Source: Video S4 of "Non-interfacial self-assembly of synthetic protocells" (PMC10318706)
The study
The authors make synthetic protocells, cell-like particles about 10 to 50 µm across with a hydrogel core (containing Matrigel) wrapped in a lipid layer (DOPE and the cationic lipid DOTAP). They test them as possible carriers of mRNA, genes or drugs.

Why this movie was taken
It follows living human 293T cells in culture incubated together with synthetic protocells. Red marks the synthetic protocells and green marks the 293T cells; the dyes used here, and whether these protocells carried any cargo, are not stated. Single merged view, no separate channel panels. The printed clock (h:mm:ss) runs from 0:00:00 to about 4:00:29; the frame interval is not stated, and many frames in the file are repeats. Scale bar 100 µm.

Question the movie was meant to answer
How do 293T cells and synthetic protocells behave towards each other, if at all, over about four hours together?

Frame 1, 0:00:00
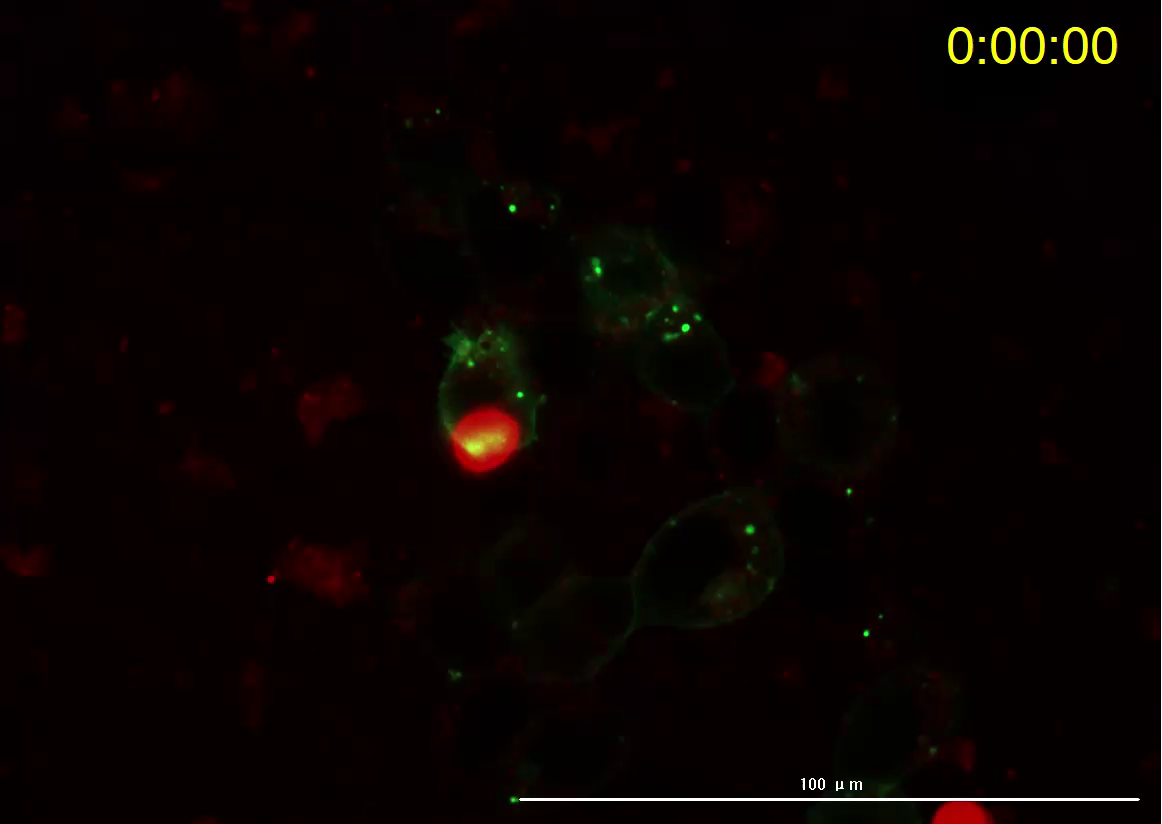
The system pairs living human 293T cells, an adherent kidney-derived line, with synthetic protocells: passive hydrogel particles wrapped in DOPE and cationic DOTAP. Cell surfaces carry net negative charge, so a DOTAP coat should stick to them. DOPE can favour membrane fusion, but plain DOTAP/DOPE liposomes enter cells mostly by endocytosis [PMC5855568]. The cells can respond actively, using actin to spread over, pull on or engulf a particle; the protocell can only be moved, deformed or dismantled. The movie asks which of these happens over four hours.

At the start, one 293T cell already has a protocell about 11 µm across, more than half its own width, against one end. The cell marker outlines the 293T cells, including a shared border between neighbours, and fills bright puncta while leaving the interiors dark. That suggests a membrane label partly internalised into endosomes. The protocell-bearing cell also has a ruffled, vacuole-containing opposite end, so its surface is probably active.

Cell marker overlaps the protocell's centre and stops at a sharp outer edge, leaving an uncovered crescent beyond it and a bare rim on the side facing the cell. The free protocell at the field's edge shows essentially no cell marker, which argues against simple bleed-through, although both particles are near the display ceiling. The cell membrane may lie over or under the particle, or dye may have passed into its lipid; one optical view cannot separate attachment from engulfment. Fainter patches of protocell label, and a dim haze of it against which some cells stand out dark, are probably shed lipid or gel.

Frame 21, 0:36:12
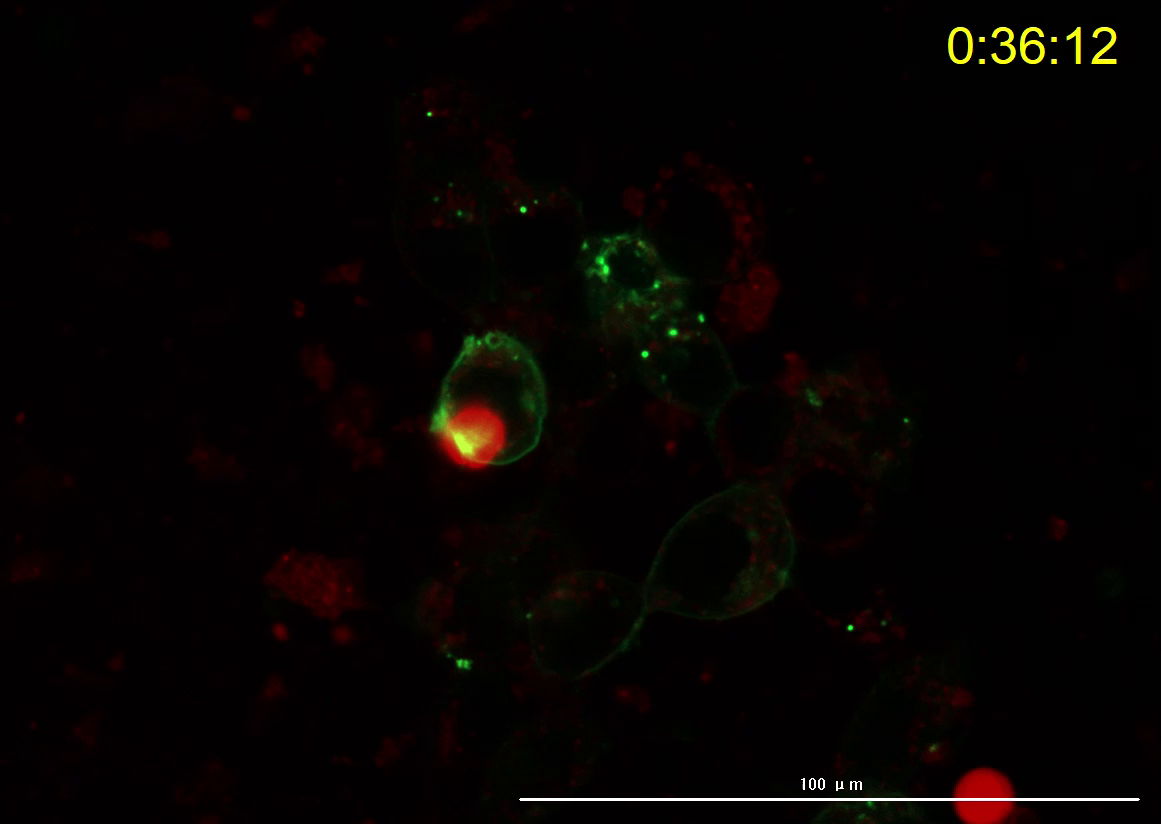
The protocell-bearing 293T cell is spreading around its particle. Its margin extended slowly along the particle's flank, and between about 30 and 36 minutes the cell rounded up. Its outline now runs beneath the protocell and then straight across its outer face, so the share of the particle projecting beyond the cell falls from roughly a fifth at the start to about a tenth, a thin crescent. That favours active spreading or early engulfment over passive sticking, though a closed compartment is not shown. The opposite end has lost much of its ruffled fringe but keeps its vacuole-like ring; folds there may have supplied membrane, with actin probably driving the advance. Cell marker now concentrates on the protocell's outer side beside a membrane tuft, perhaps where the spreading edge is gathering; rotation of the pair could contribute.

Fine protocell-label puncta also become more numerous in neighbouring 293T cells, ringing one dark interior, while the haze of label in the medium fades to less than half. They are probably taking up shed lipid by endocytosis, although surface-bound debris or a focus shift could look similar, and settling or bleaching could also thin the haze. The free protocell has moved but remains round and unwrapped.

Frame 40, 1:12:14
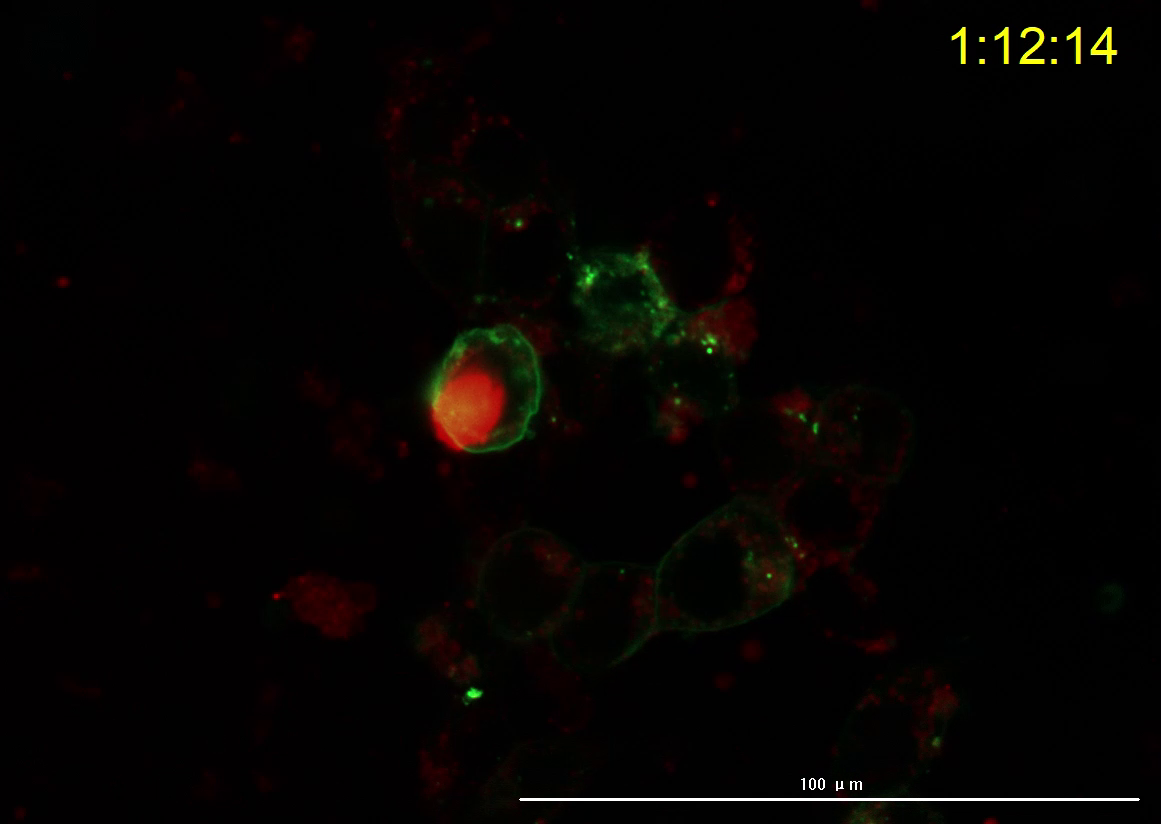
The 293T cell now holds its protocell deeper inside its outline, and the particle has changed shape. For about 30 minutes the pair stayed nearly still while the cell-marker patch on the protocell's outer side slowly faded, as if gathered membrane were dispersing. Then, between about 1:06 and 1:12, the protocell turned from round to oval, shifted about 2 µm toward the cell middle and took up more of the cell's cross-section, while the cell itself did not enlarge. A soft hydrogel squeezed by the cortex, probably under actomyosin tension, could do this; gel swelling or rotation of the pair could too. The cell outline still crosses the particle near its outer edge, leaving less of it projecting than before, which favours engulfment, but sealing remains unproven. The vacuole-like ring at the opposite end cleared only after about 0:48.

Neighbouring 293T cells show more perinuclear protocell-label puncta, consistent with continuing endocytosis of shed material. The free protocell drifted out of view, still unwrapped.

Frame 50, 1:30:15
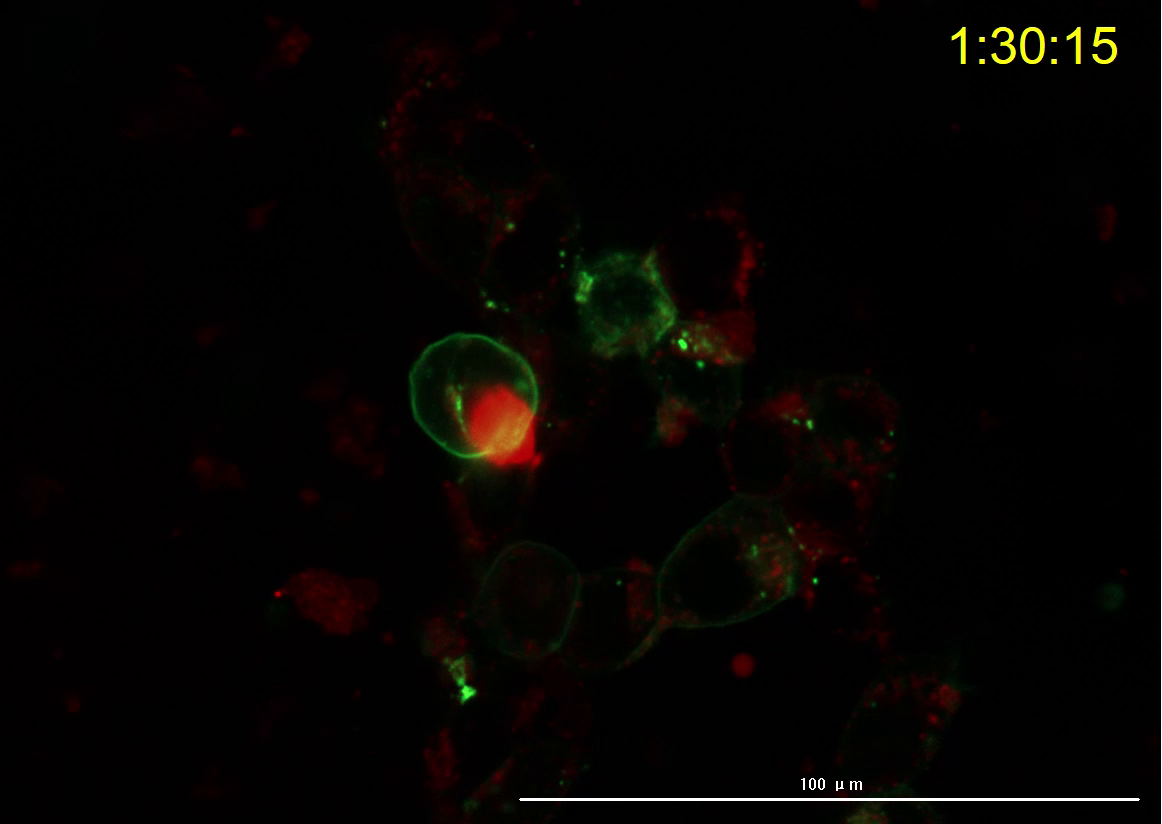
The protocell-bearing 293T cell has rapidly remodelled its surface around the particle. By 1:18 it had pushed out a smooth, rounded, nearly empty-looking lobe beside the protocell. By 1:24 the lobe had merged into one contour, leaving a strip of cell marker along the particle's inner face, and by 1:30 the cell was round and about 20-21 µm across. It had widened from about 17 µm while its length stayed near 20 µm, so its section grew only by about 15%. This resembles a large bleb, where membrane lifts off the cortex and pressurised cytoplasm fills it; the strip may be former surface membrane now folded inside. Cell swelling from cationic-lipid damage, or rotation of the pair, could contribute.

The protocell looked enclosed at 1:24, but now its angular tip protrudes on the opposite side of the cell, with the cell outline crossing it. That weakens my earlier engulfment reading: the particle is deformable and probably still partly outside, or lies above or below the cell. Neighbouring 293T cells keep their protocell-label puncta but change little.

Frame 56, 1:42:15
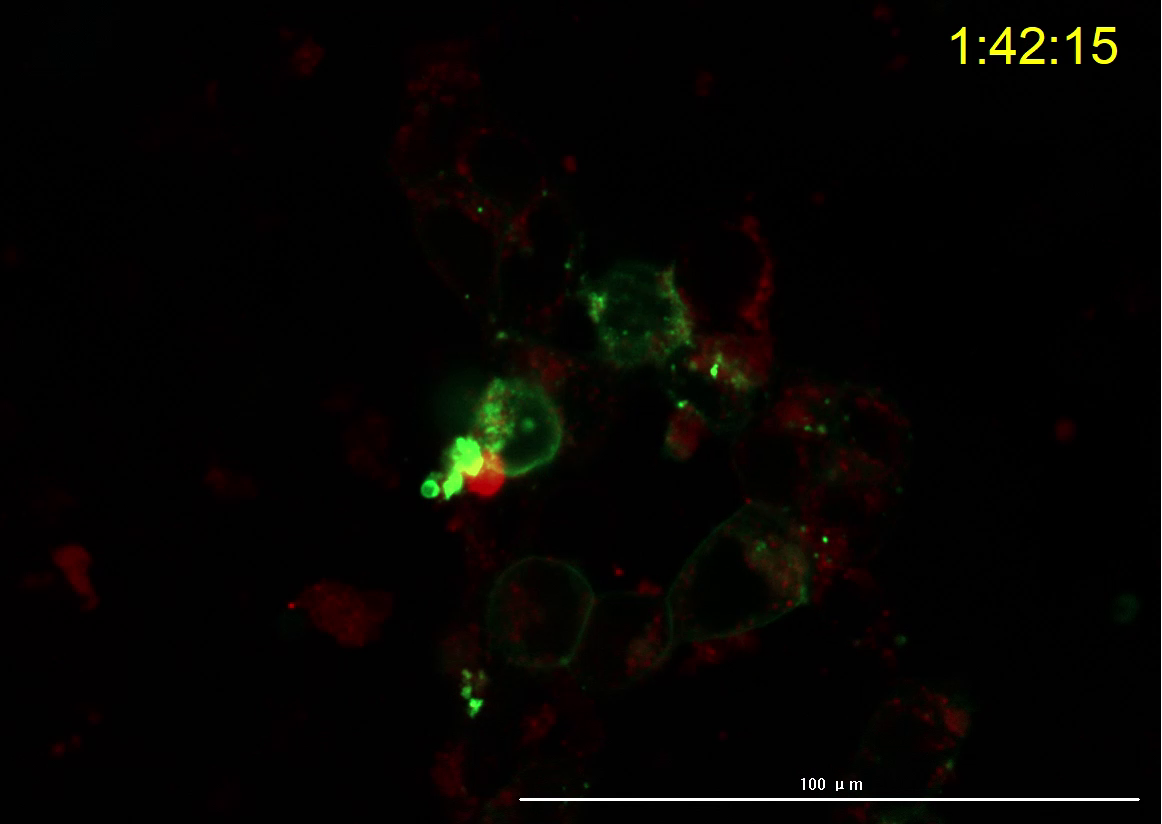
The protocell-bearing 293T cell loses its swollen shape and collects a mass of membrane where it meets the protocell. By 1:36 a faint lobe sits beside a smaller, well-outlined cell body, and the strip of cell marker runs along the boundary between them. This supports the strip being original cell surface at the base of a bleb. By 1:42 the lobe is only haze, the main outline has shrunk from about 21 to 15 µm, and a granular marker patch lies where the strip was. The bleb may have retracted under actomyosin, ruptured or rotated out of view.

Intense marker-rich vesicles appear abruptly beside the protocell between 1:30 and 1:36, then brighten and spread by 1:42, one as a clear ring beyond the cell. They could be shed or blebbing membrane, or cell dye mixing with protocell lipid, and they raise the possibility of injury or early death. The protocell sits at the cell's edge, its visible section down from about 12 to 7 µm, with much of the loss already present at 1:36, through tilting or loss of material. Stable engulfment therefore now looks unlikely. Neighbouring cells largely keep their form, arguing against general toxicity so far.

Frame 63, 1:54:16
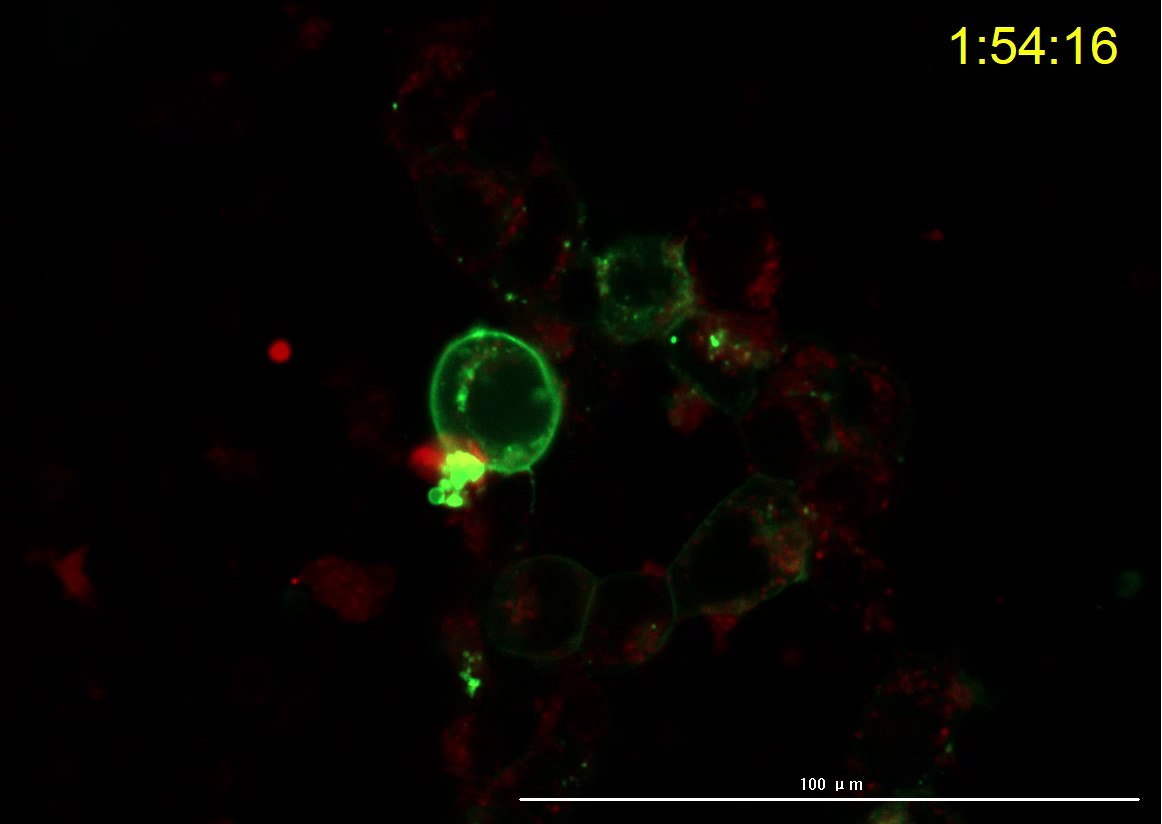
The protocell-bearing 293T cell re-expands, with its surface still continuous. By 1:48 its outline has lengthened into a bean shape where only haze remained before. By 1:54 it is a smooth sphere about 21-23 µm across with an unbroken, strongly marked rim. Rupture of the lobe therefore looks unlikely, and part of the earlier shrinkage was probably tilting out of the optical section. The former marker patch is now an arc well inside the rim, consistent with old surface left beneath a refilled bleb, or with endosomes around the nucleus. Osmotic swelling after membrane damage is possible; rounding for mitosis could look similar, but no chromosome label tests it.

A thin thread, a stub at 1:48, now extends from the cell's base toward a neighbour, probably a retraction fibre left as adhesion loosens.

The protocell now appears on the other side of the vesicle cluster, mostly outside the cell, so the complex has probably turned. It remains attached without clear engulfment, while neighbouring cells largely keep their form.

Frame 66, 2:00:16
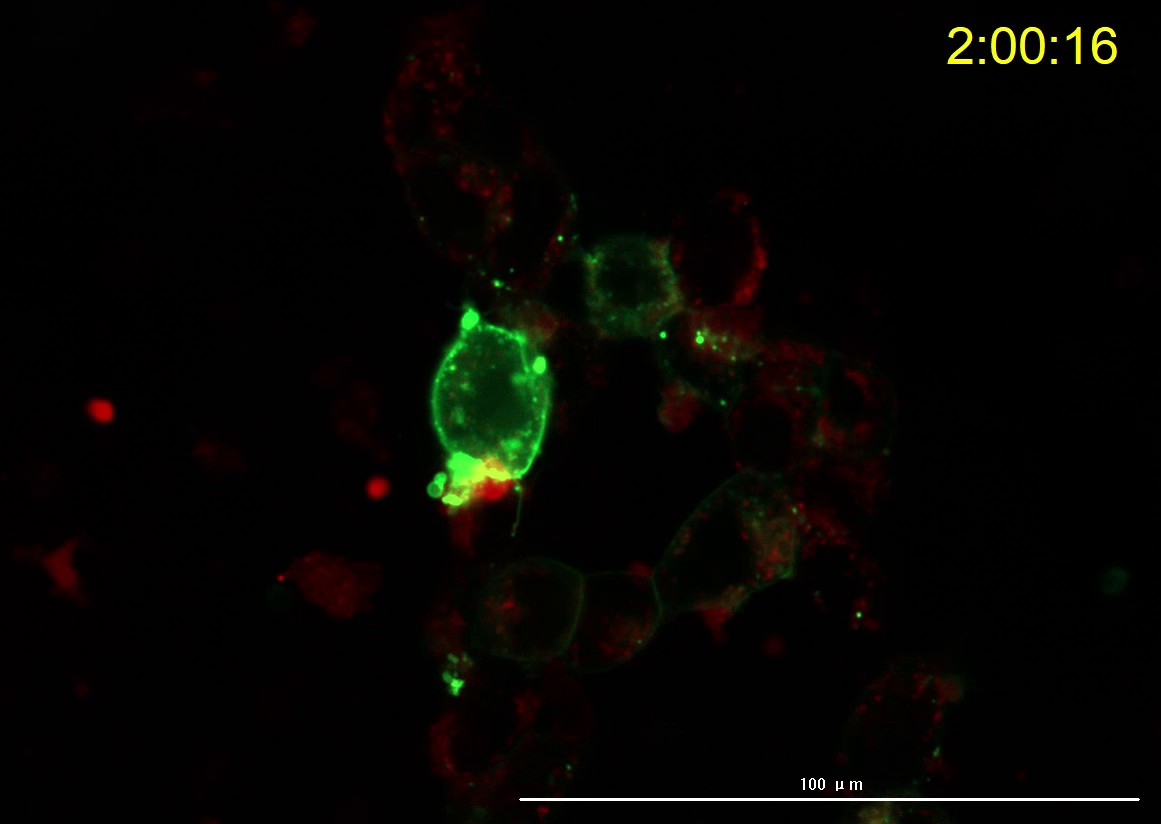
The protocell-bearing 293T cell loses its smooth, inflated form and its surface becomes crowded with small membrane structures. It narrows from about 21 to 19 µm while staying roughly 24 µm long, and its even rim turns beaded, with a fold and two intense marker-rich knobs away from the protocell. In other blebbing cells, a rebuilt actomyosin cortex bunches slack membrane this way, so deflation with membrane folding is likely; the knobs could also be shed vesicles. The internal arc has broken into scattered patches and more marker lies inside, suggesting membrane uptake, or dye leaking through a damaged surface. The largely continuous outline argues against lysis. The basal thread persists.

Protocell material now sits against the cell base beside the thread, overlapping broadly with marker-rich membrane, so mixing is plausible but fusion unproven. Material on the cluster's other side has gone and a 4 µm particle lies nearby: perhaps a detached fragment, perhaps a drifting protocell. My inference that the complex had turned is therefore less secure.

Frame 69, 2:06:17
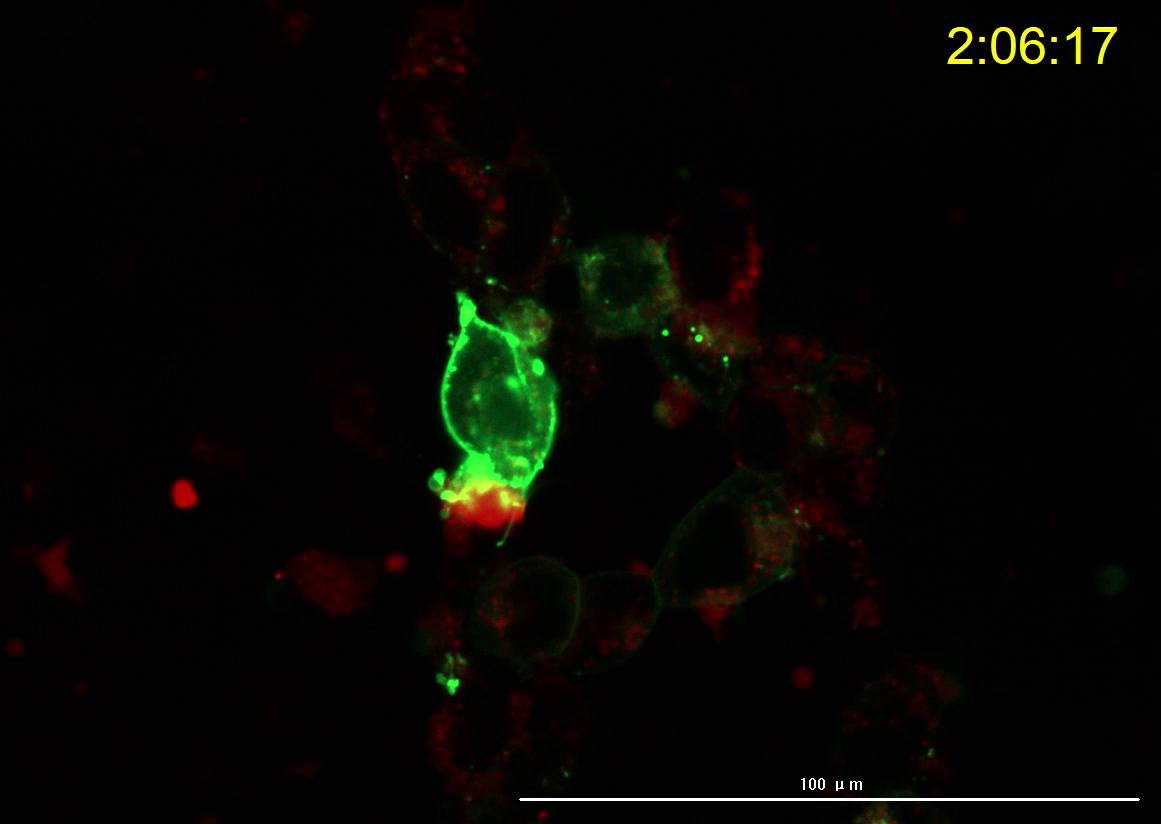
The protocell-bearing 293T cell changes from a rounded to a tapered shape while keeping a continuous surface. It lengthens from about 26 to 30 µm including its tip, at a similar width. The knob farthest from the protocell is drawn into a point, and the opposite end narrows into a marker-rich neck. This suggests tension between two attachment sites, probably actomyosin pulling against the protocell and a contact near the upper neighbours. Turning or passive collapse could look similar. The side fold now runs deeper, with a dim strip of cytoplasm outside it, perhaps a new bleb over old surface.

A granular body at the cell's shoulder now carries both markers. It lay beside this end of the cell for over an hour as a dim clump of protocell label with little or no distinct cell marker, so it is probably shed protocell material that is acquiring cell membrane or dye, rather than a bleb alone.

The attached protocell's visible section grows by about half, from roughly 47 to 72 µm², too abruptly for likely growth; tilting or flattening fits better. Most of it remains outside the cell, supporting adhesion with local mixing, not engulfment. At least two free particles have shifted, so the nearby 4 µm particle need not be its fragment.

